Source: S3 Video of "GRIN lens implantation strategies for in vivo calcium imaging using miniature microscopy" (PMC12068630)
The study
A lab protocol. The authors describe surgeries for implanting gradient-index (GRIN) relay lenses in the mouse brain, so that a head-mounted one-photon miniature microscope can record neuronal calcium signals in deep regions during free behaviour.

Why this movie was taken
It is the example raw recording from IL, a subregion of the medial prefrontal cortex, made with a UCLA Miniscope V4 through a relay lens 0.5 mm in diameter and 6.1 mm long. Mice were six to eight weeks old at surgery; baseplating and recording followed about three weeks of recovery. Single greyscale panel of raw fluorescence, before motion correction or cell extraction. The signal comes from a genetically encoded calcium indicator (GCaMP type; the exact construct is not given in the main text), brighter when calcium rises. One-photon excitation also collects out-of-focus background, and cells at the lens edge can look distorted. Frame rate, scale and the animal's behaviour are not stated.

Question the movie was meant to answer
What can be seen through this lens in IL, and does the fluorescence change over time, and where in the field?

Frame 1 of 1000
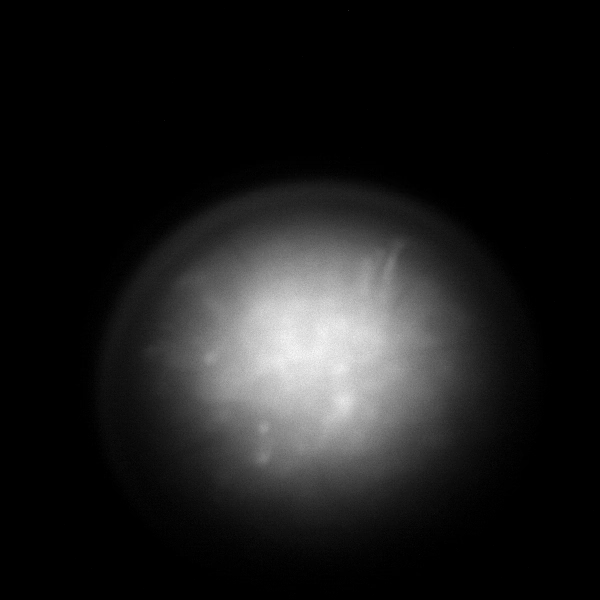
The infralimbic cortex holds excitatory pyramidal neurons and local inhibitory interneurons, and it sends output to targets such as the amygdala and hypothalamus; other work ties it to extinction of fear and flexible control of behaviour. When one of these neurons fires, voltage-gated channels let calcium in, the GCaMP-type indicator binds it and brightens, and the signal fades over hundreds of milliseconds or longer as pumps and exchangers clear the calcium. The recording therefore tests whether cells beneath the lens, some three weeks after it displaced the overlying tissue, still express the indicator and produce such transients.

At this moment the tissue shows indicator fluorescence, mostly as a diffuse glow through the middle of the field, which probably sums neuropil and out-of-focus cells above and below the focal plane. A few compact spots stand out from it, the strongest just off centre and fainter ones toward the periphery, and these are probably cell bodies. Paired curved streaks near the lens margin could be dendrites or other processes, though edge distortion can also stretch cells. One frame cannot separate a firing neuron from one that simply expresses more indicator or sits in better focus; only brightening and decay over time will show that.

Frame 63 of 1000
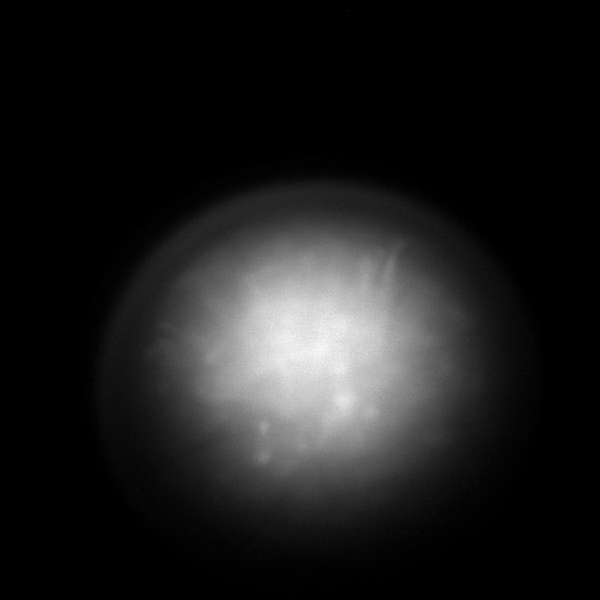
At least one infralimbic neuron has probably fired: a compact spot beside the brightest off-centre cell is not distinguishable at first, emerges faintly late in the interval and is clear by its end. Its brightest neighbour stays lit, and the pair of cells lower in the field hold steady, so tissue movement or a general change in light would not easily explain one local rise. The likely cause is spike-driven calcium entry, with its decay still to be seen.

A cell toward the opposite side of the lens does the reverse. Its compact signal fades into a dim, elongated patch, as expected if calcium were being cleared after activity before the recording began. A weaker source next to it brightens meanwhile, which helps to make the patch look elongated. Fine streaks near that margin also brighten over the last third, possibly active processes. The central glow gains a few per cent late on, but so does tissue toward the lens margins, so a small change in light is as likely as summed neuropil activity.

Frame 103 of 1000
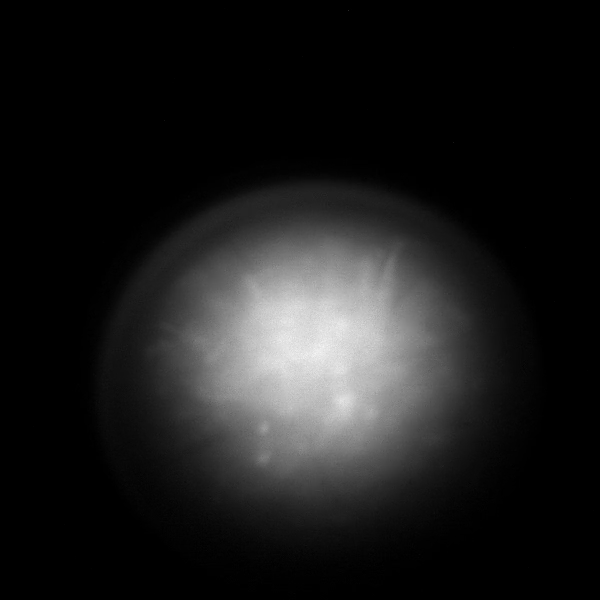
The small infralimbic cell beside the brightest one reaches its peak about midway through this interval and then begins to dim, the first decay seen from a cell whose rise was also seen. Measured against its surroundings it has lost little of its contrast by the end, so calcium is only starting to be cleared.

The most conspicuous change is not neuronal. Soon after the interval begins the whole field brightens by about 5–7% in a single step, stays level for some 18 frames and drops back equally suddenly. The lower pair, the brightest cell, the haze and even the lens rim share it. Pooled calcium in neuropil would not switch on and off that abruptly, nor with similar size everywhere, so a change in excitation light or detection is much more likely.

A thin streak at the upper edge of the glow gains contrast steadily through the step, and a diffuse patch on the flank does too. Both rises are local while the lower pair's contrast hardly changes, so they probably reflect calcium in a process and in an out-of-focus source.

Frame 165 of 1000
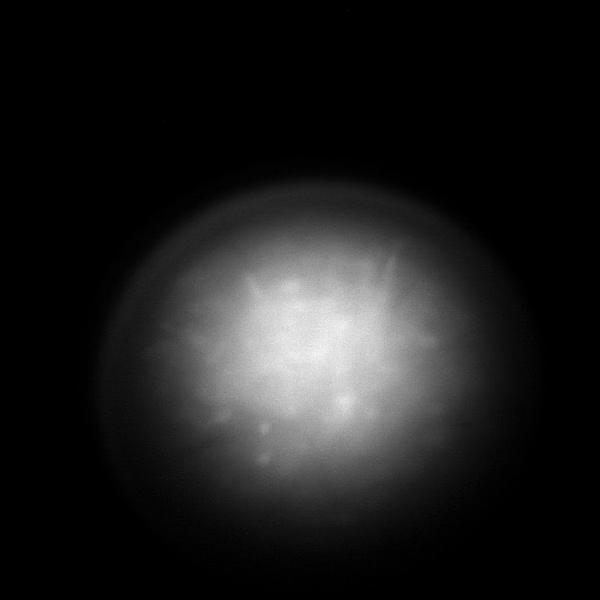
Different infralimbic neurons become active at different times here. A cell at the upper edge of the glow emerges early and strengthens to the end, and one on the flank nearest the small active cell brightens over much the same period. A third, beside the lower pair on its outer side, appears over the last part, and a peripheral soma on the opposite flank starts to rise close to the same time. These staggered onsets fit separate bouts of spiking and calcium entry. The gradual climb of the first, spread over some 50 frames, probably reflects repeated spikes adding calcium faster than it is cleared.

Meanwhile the small cell beside the brightest one falls to about half of its peak contrast, following a smooth decay. That rise and fall makes a calcium transient its likeliest explanation, although clearance is far from complete. The lower pair stays nearly constant in contrast and sharpness, so a general light or focus change is unlikely. The pair's steadiness suggests resting indicator fluorescence or sustained activity; this movie cannot yet tell which.

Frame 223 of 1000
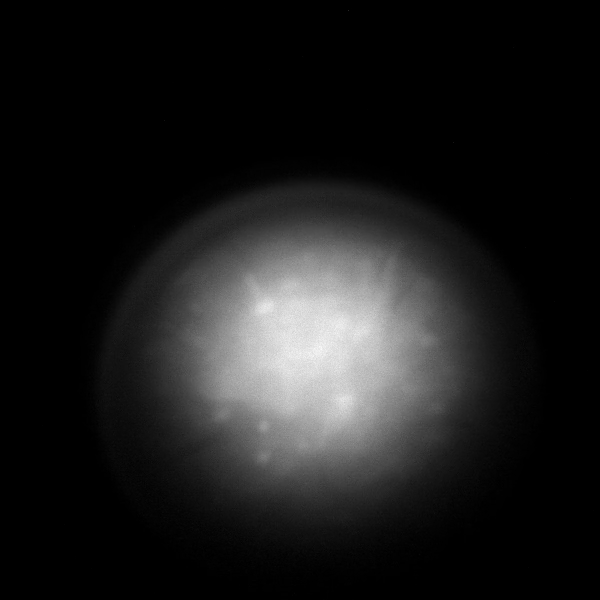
A further infralimbic neuron becomes strongly active at the inner end of the thin streak on the upper edge of the glow. Its soma is not distinguishable at first, emerges faintly before midway and brightens to the end, exceeding the local contrast of the brightest off-centre cell. This steady climb probably reflects repeated spiking, with calcium entering faster than it is cleared. The streak may be its dendrite, but it had brightened well before the soma and does not rise with it, so alignment alone cannot prove they belong together.

Another cell, on the opposite flank of the glow, appears around the same time but then levels off, while the upper-edge cell that rose last interval fades, as expected from calcium clearance. The cell beside the lower pair peaks early and starts to decline. For about 20 frames early on the whole field, lower pair included, is some 4% brighter, with an abrupt onset and end. This is a change in light or detection and cannot account for the soma's continuous climb. Opposite changes in nearby cells and a steady lower pair favour cell-specific activity.

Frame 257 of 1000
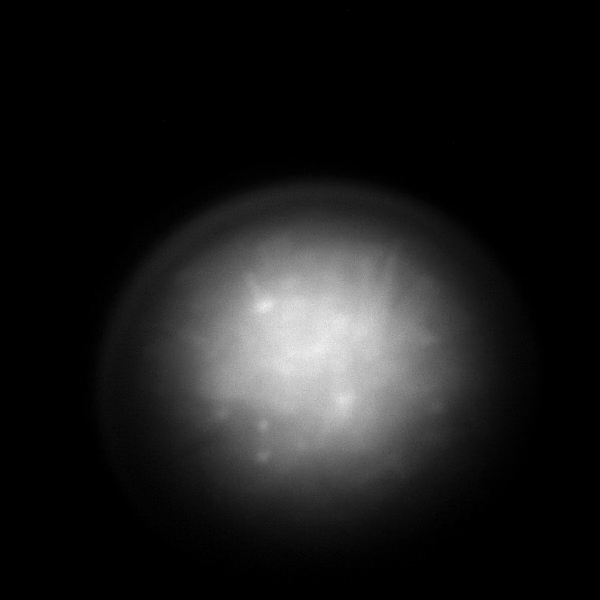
The infralimbic neuron at the inner end of the thin streak completes its rise. Its soma keeps gaining contrast through most of the interval, peaks near frame 250 and has only just begun to ease, so calcium entry outpaced pumps and exchangers until late and the balance is now tipping toward clearance. The streak does the opposite and loses about a quarter of its contrast while the soma still climbs, which makes it less likely to be that cell's dendrite.

Cells on the opposite flank of the glow, and the one beside the lower pair, lose contrast gradually, as expected if their firing has slowed and calcium is being cleared. Since the streak-end soma rises while these fade, activity is probably shifting between neurons; the lower pair's steady contrast argues against a focus change.

Brief dimmings of about 9% early and late in the interval affect the glow, the bright cells, the lower pair and the lens rim together and reverse within a few frames, so they are changes in light or detection rather than synchronous silencing.

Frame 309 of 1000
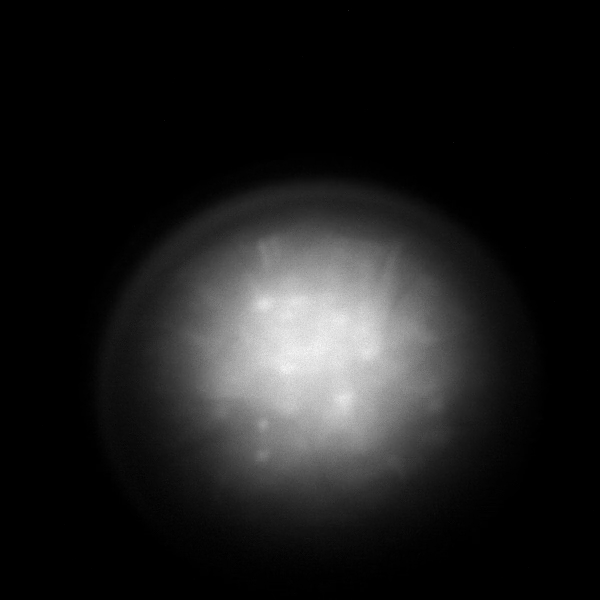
Activity in the infralimbic cortex shifts again, from the streak-end soma to cells within and along the glow. That soma stays bright but loses about a quarter of its signal by the end, as expected if its spiking slowed and calcium clearance overtook entry. Meanwhile a cell between the glow's centre and the lower pair sharpens gradually from a faint patch, and another on the opposite flank emerges after the first frames and reaches its peak at the end. A fainter spot beside the streak-end soma strengthens too. These separate onsets probably reflect new bouts of spiking, although haze makes the weaker cells harder to delimit.

The streak beside the soma goes on fading, but it began to fade while the soma was still rising, so their shared decline is weak evidence that they are one cell. A different structure farther toward the margin brightens strongly over the same period. The lower pair keeps its contrast and sharpness, so a local calcium rise in a process or distorted cell is likelier than a focus shift.

Another brief dimming, near midway, affects the glow and lower pair together and reverses, again favouring a change in light or detection over shared silencing.

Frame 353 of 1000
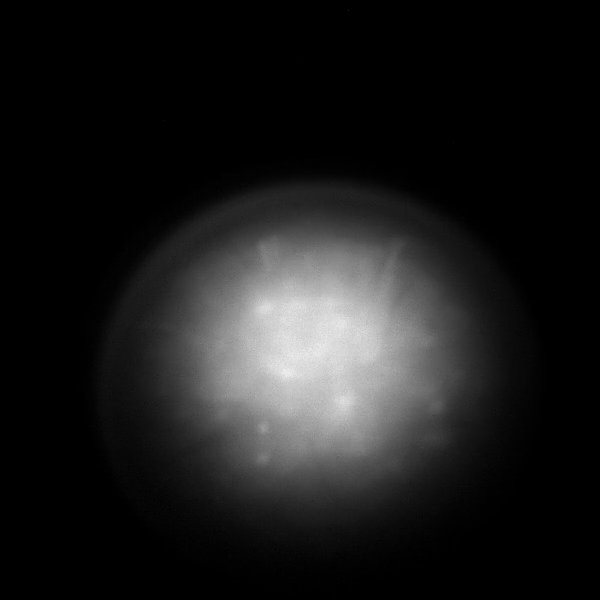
The infralimbic neuron on the flank of the glow that had just become active starts to wind down. Its soma loses contrast from early in the interval and keeps about three fifths of its signal at the end, as expected if spiking slowed and calcium clearance overtook entry. The streak-end soma also declines smoothly but is still visible, in keeping with its earlier fall.

The cell between the glow's centre and the lower pair behaves differently: it brightens a little further, and from about a quarter of the way through, its signal extends to one side, becoming clearly elongated by the end. Calcium may have risen in a proximal dendrite or in an overlapping neighbour; one-photon haze prevents a choice between them.

A peripheral soma and one marginal streak also brighten. The streak's rise began before all the cells drifted together slightly, and the lower pair neither sharpens nor blurs, so local calcium entry explains these better than focus. A uniform brightening of about 5% late in the interval, abrupt at both ends and shared by the pair, is a change in light or detection.

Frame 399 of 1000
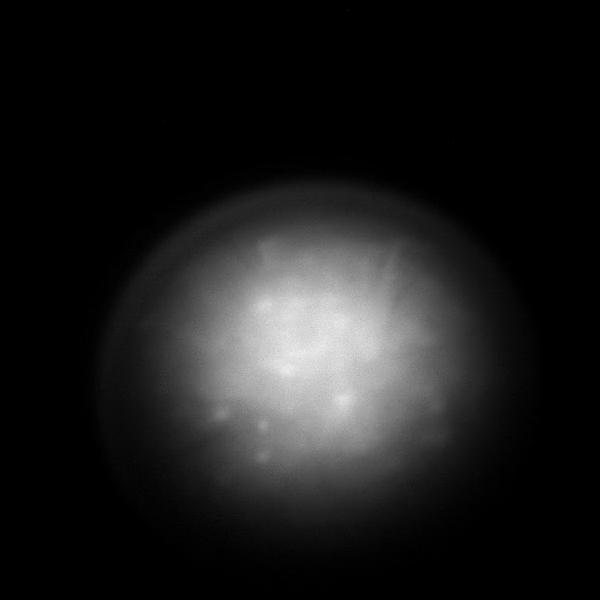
An infralimbic neuron beside the lower pair, on the side away from the elongated central cell, fires again. A soma at this same site had risen and partly decayed earlier, and its signal is down to a vague patch for the first part of the interval. It begins to climb about midway and gains contrast quickly to the end, overtaking its first peak. Repeated spiking, with calcium entering faster than it is cleared, probably explains the second rise, added to what remained from the first. The lower pair right next to it barely changes and the central glow dims slightly, so neither brighter light nor added haze accounts for it.

The peripheral soma that had brightened loses contrast steadily and the marginal streaks begin to weaken, as expected from clearance; the pair's unchanged sharpness gives no sign of a focus shift.

The central cell keeps its calcium high, but the extension at its side loses about a third of its signal. Two sources with different time courses fit an overlapping neighbour better than a dendrite of the same cell, although a dendrite that clears calcium faster is not excluded.

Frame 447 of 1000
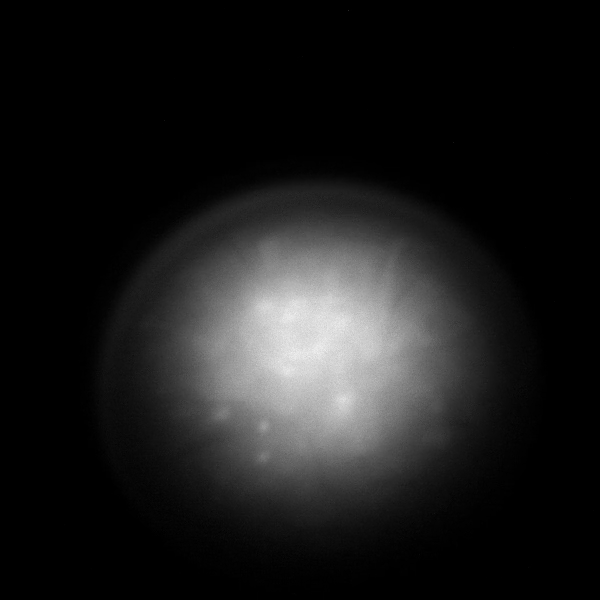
The infralimbic neuron beside the lower pair passes the peak of its second bout and begins to decline. Its soma is strongest early in the interval, then dims slowly and stays distinct, still with more than four fifths of its signal, as expected if spiking slowed and calcium clearance has just overtaken entry. The lower pair next to it stays steady, so this is not a general loss of light or focus.

The elongated central cell also weakens, and its side extension becomes harder to separate from the haze. Its sustained calcium signal is therefore probably subsiding.

Activity meanwhile appears in the upper glow: a small spot beside the upper-edge soma emerges before midway and is clearest at the end, while that soma blurs into its surroundings. A new bout of spiking there is likely, although overlapping out-of-focus cells could contribute. A spot on the flank opposite the lower pair rises too, and a diffuse patch on the pair's own flank starts to brighten late. The peripheral soma that was already fading falls to less than half of its peak.

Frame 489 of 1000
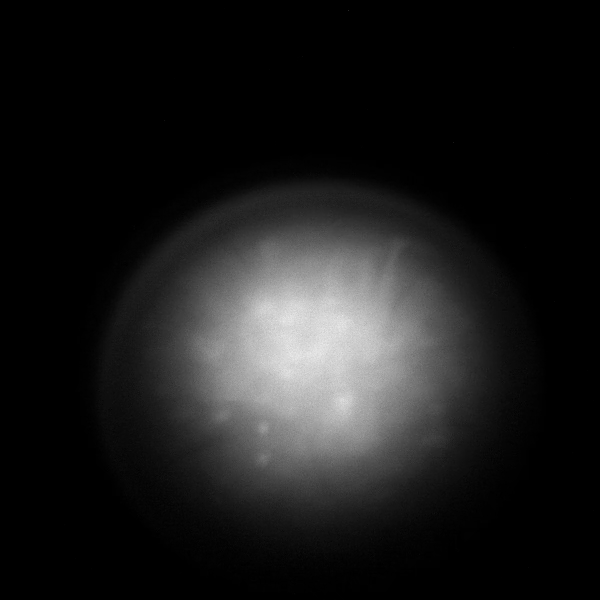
Infralimbic activity under the centre of the lens subsides while a source on the flank, on the lower pair's side, becomes active. A diffuse patch there, at the site of the cell that was fading when the recording began, roughly doubles its contrast by the end, probably as repeated spikes bring calcium in. Just above the lower pair a second signal starts to emerge in the last frames, still too faint to judge.

The once-elongated central cell weakens gradually toward a faint spot in the haze. The soma beside the lower pair continues its decline but remains visible. Both fit spiking that has slowed, with pumps and exchangers now removing calcium faster than it enters. The brightest off-centre cell and the pair stay distinct, so the indicator signal has not collapsed everywhere.

A streak near the margin also brightens late and is strongest at the end. All the cells drift together slightly around that time, but the pair hardly changes in width and these rises are confined to particular sites, so calcium entry is likelier than a tilt or axial shift.

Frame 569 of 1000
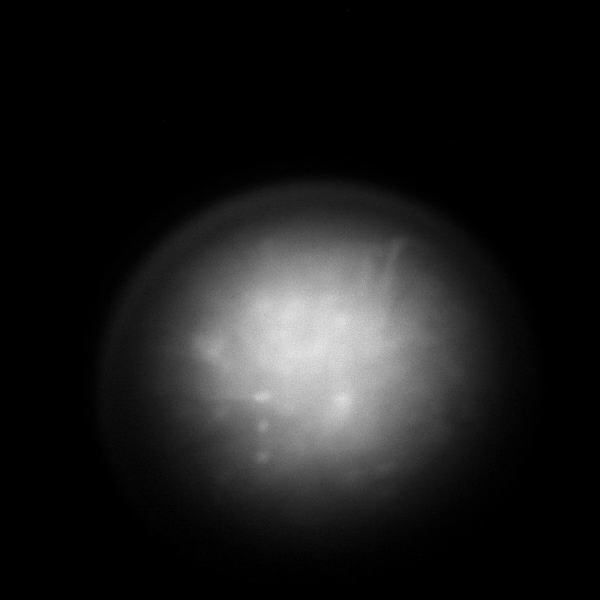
A previously silent or very dim infralimbic neuron becomes active just above the lower pair. Its soma is barely detectable early, distinct before midway and strongest around frame 553, when it begins to ease slightly. A climb over some 60 frames probably reflects repeated spiking, with calcium entering faster than it is cleared. The adjacent pair hardly changes, so a general light or focus change is unlikely to explain it. A thin line running from this flattened soma toward the periphery brightens modestly with it and could include a dendrite, but an edge was already visible there, so part of it may border a vessel or tissue shadow.

The patch on the near flank also strengthens to a peak shortly before the end, and a second source on its inner side rises weakly with it. Beyond the brightest off-centre cell, toward the lens margin, two small patches appear, probably further active cells distorted near the lens edge. Meanwhile the once-elongated central cell merges into the haze and the soma beside the pair loses about half of its remaining signal, consistent with continued clearance. Brief dimmings are shared across the field and reverse, so they do not indicate silencing.

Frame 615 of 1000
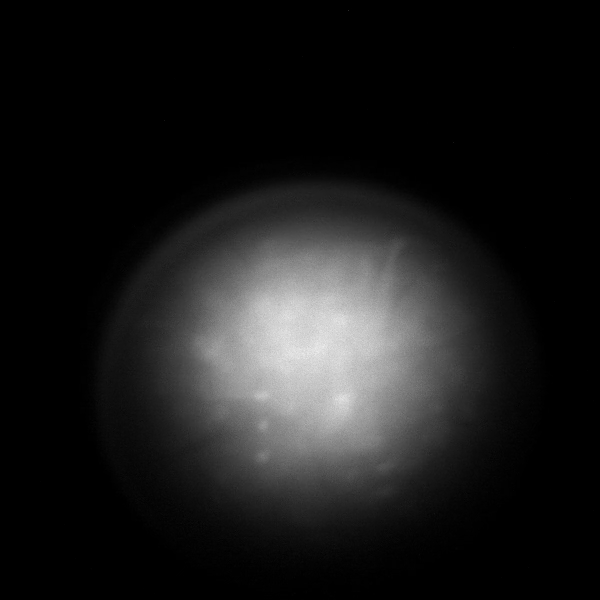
The infralimbic neuron just above the lower pair passes its peak and begins to decline. Its soma loses contrast gradually and remains visible with about two thirds of its peak signal at the end, as expected if spiking has slowed and calcium clearance now exceeds entry. This begins the fall that follows its rise, strengthening the case for a transient. The lower pair hardly changes in contrast, so added haze or a focus change is not the main cause. The thin line beside the soma weakens along with the cell but persists near its earlier strength, which fits a standing tissue or vessel border with perhaps a process along it.

The patch on the near flank softens slightly, consistent with subsiding activity. Beyond the brightest off-centre cell, toward the lens margin, a second patch becomes visible early beside an existing one and strengthens to the end. It starts to rise before the cells drift slightly together, and the pair stays equally sharp, so a newly active cell is the likelier explanation.

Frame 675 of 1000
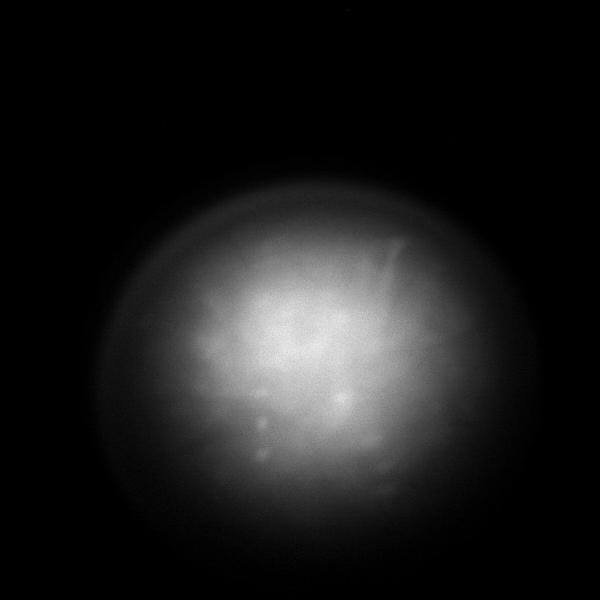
The infralimbic neuron just above the lower pair continues back toward baseline, as expected when spiking has slowed and pumps and exchangers remove calcium faster than it enters. Its soma fades to rather less than half of its peak signal, leaving a faint patch. The pair below stays distinct, so general light loss or defocus is unlikely, and the gradual rise and longer fall now resemble a transient prolonged by repeated spikes.

Weak activity starts elsewhere. Between the brightest off-centre cell and the lens margin, a small patch at the edge of the glow goes on gaining definition until about frame 660 and persists. On the near flank, a diffuse patch farther up peaks near the same time, and a spot between the lower pair and the lens margin begins to rise. These are probably neurons taking up calcium. A marginal streak brightens again before the cells drift briefly together late in the interval, and the pair's contrast does not change with that drift, so focus explains little of this. One of the peripheral patches near the margin dims by the end, which fits falling calcium.

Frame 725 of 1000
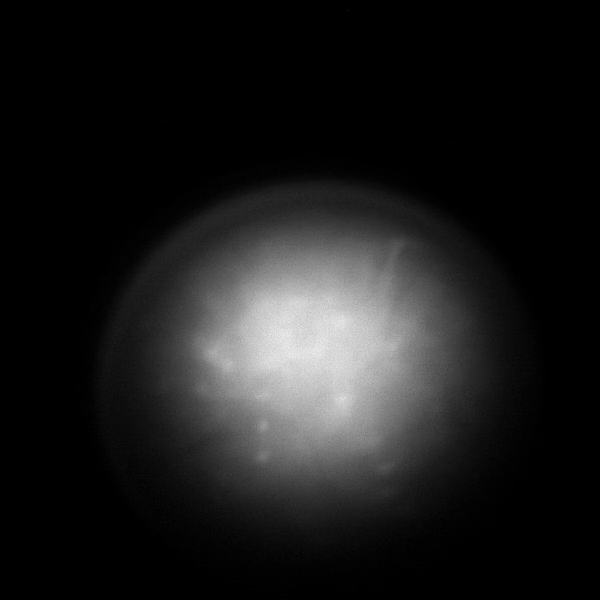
Infralimbic activity moves to the flank of the glow on the lower pair's side, where two adjoining neurons probably become active. A diffuse patch there gains contrast from early in the interval, and a second compact spot emerges on its inner side before midway. Both strengthen to the end, more clearly than almost anything else in the field. The outer patch had brightened before, so this is a repeat bout there, now with a much stronger inner partner. Overlapping rises in neighbours could reflect shared input, but a soma and its proximal dendrite could look the same. The lower pair and central glow change little, so brighter light is unlikely; repeated spiking that adds calcium faster than it is cleared fits better.

A weaker spot on the opposite flank rises over the same frames and persists. Beyond the brightest off-centre cell, one marginal patch brightens while those on either side of it fade, which suggests separate sources. The soma above the pair stays faint, with about a third of its peak signal left.

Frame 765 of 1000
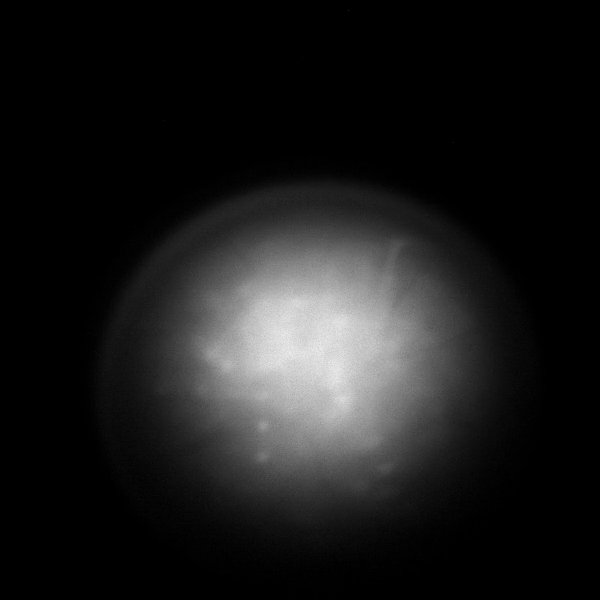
An infralimbic neuron on the glow's central side of the brightest off-centre cell probably begins a calcium transient. Its signal is absent from the haze at first, appears as a vague patch around midway and strengthens to the end, nearly bridging to that bright cell. Repeated spiking that adds calcium faster than it is cleared fits this gradual rise. The patch is broad and soft-edged, so the source probably lies slightly out of focus, or includes a proximal dendrite or more than one cell.

The two adjoining flank sources hold through the first half, then weaken together while staying visible, as expected if their spiking slows. Their shared rise and fall suits either common input or one cell's soma and dendrite. The weaker spot on the opposite flank also fades late. With the lower pair nearly steady, these opposite changes favour activity passing between cells over a light change. A faint marginal patch appears late beyond the pair, too weak to call active.

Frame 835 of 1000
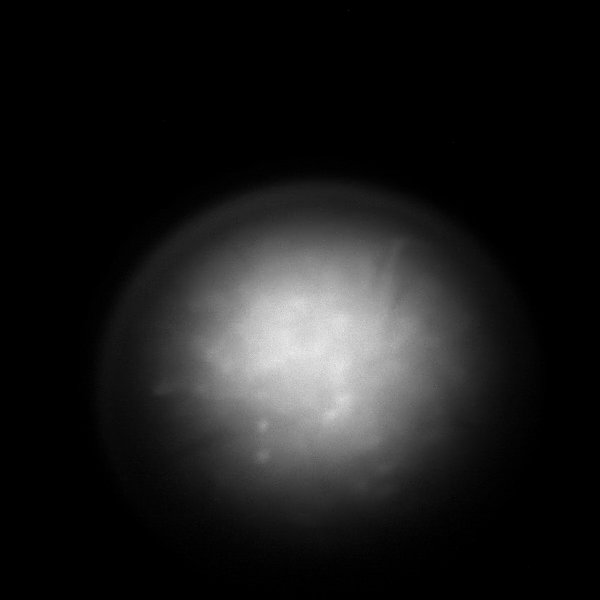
An infralimbic neuron immediately beside the brightest off-centre cell, on the side facing the lower pair, becomes active. Its compact spot separates from the haze before midway, strengthens to a peak near frame 823 and holds to the end, probably as repeated spikes add calcium faster than it is cleared. It lies on the opposite side of the bright cell from the small cell that fired early in the recording, so it is a different neuron. A weaker source just inward of it rises earlier and is already declining.

The broad source on the central side of the bright cell peaks early and has lost contrast by the end, a rise and fall that supports a transient. The two flank sources and the patches beyond the bright cell also fade, as expected with calcium clearance. Meanwhile the marginal patch beyond the pair, previously too weak to judge, gains contrast steadily and now plausibly marks an active cell or process, since the pair keeps its sharpness. A brighter spell early on, abrupt at both ends, and a brief dimming near the end are shared by the whole field, so they come from light or detection and cannot explain these opposite local trends.

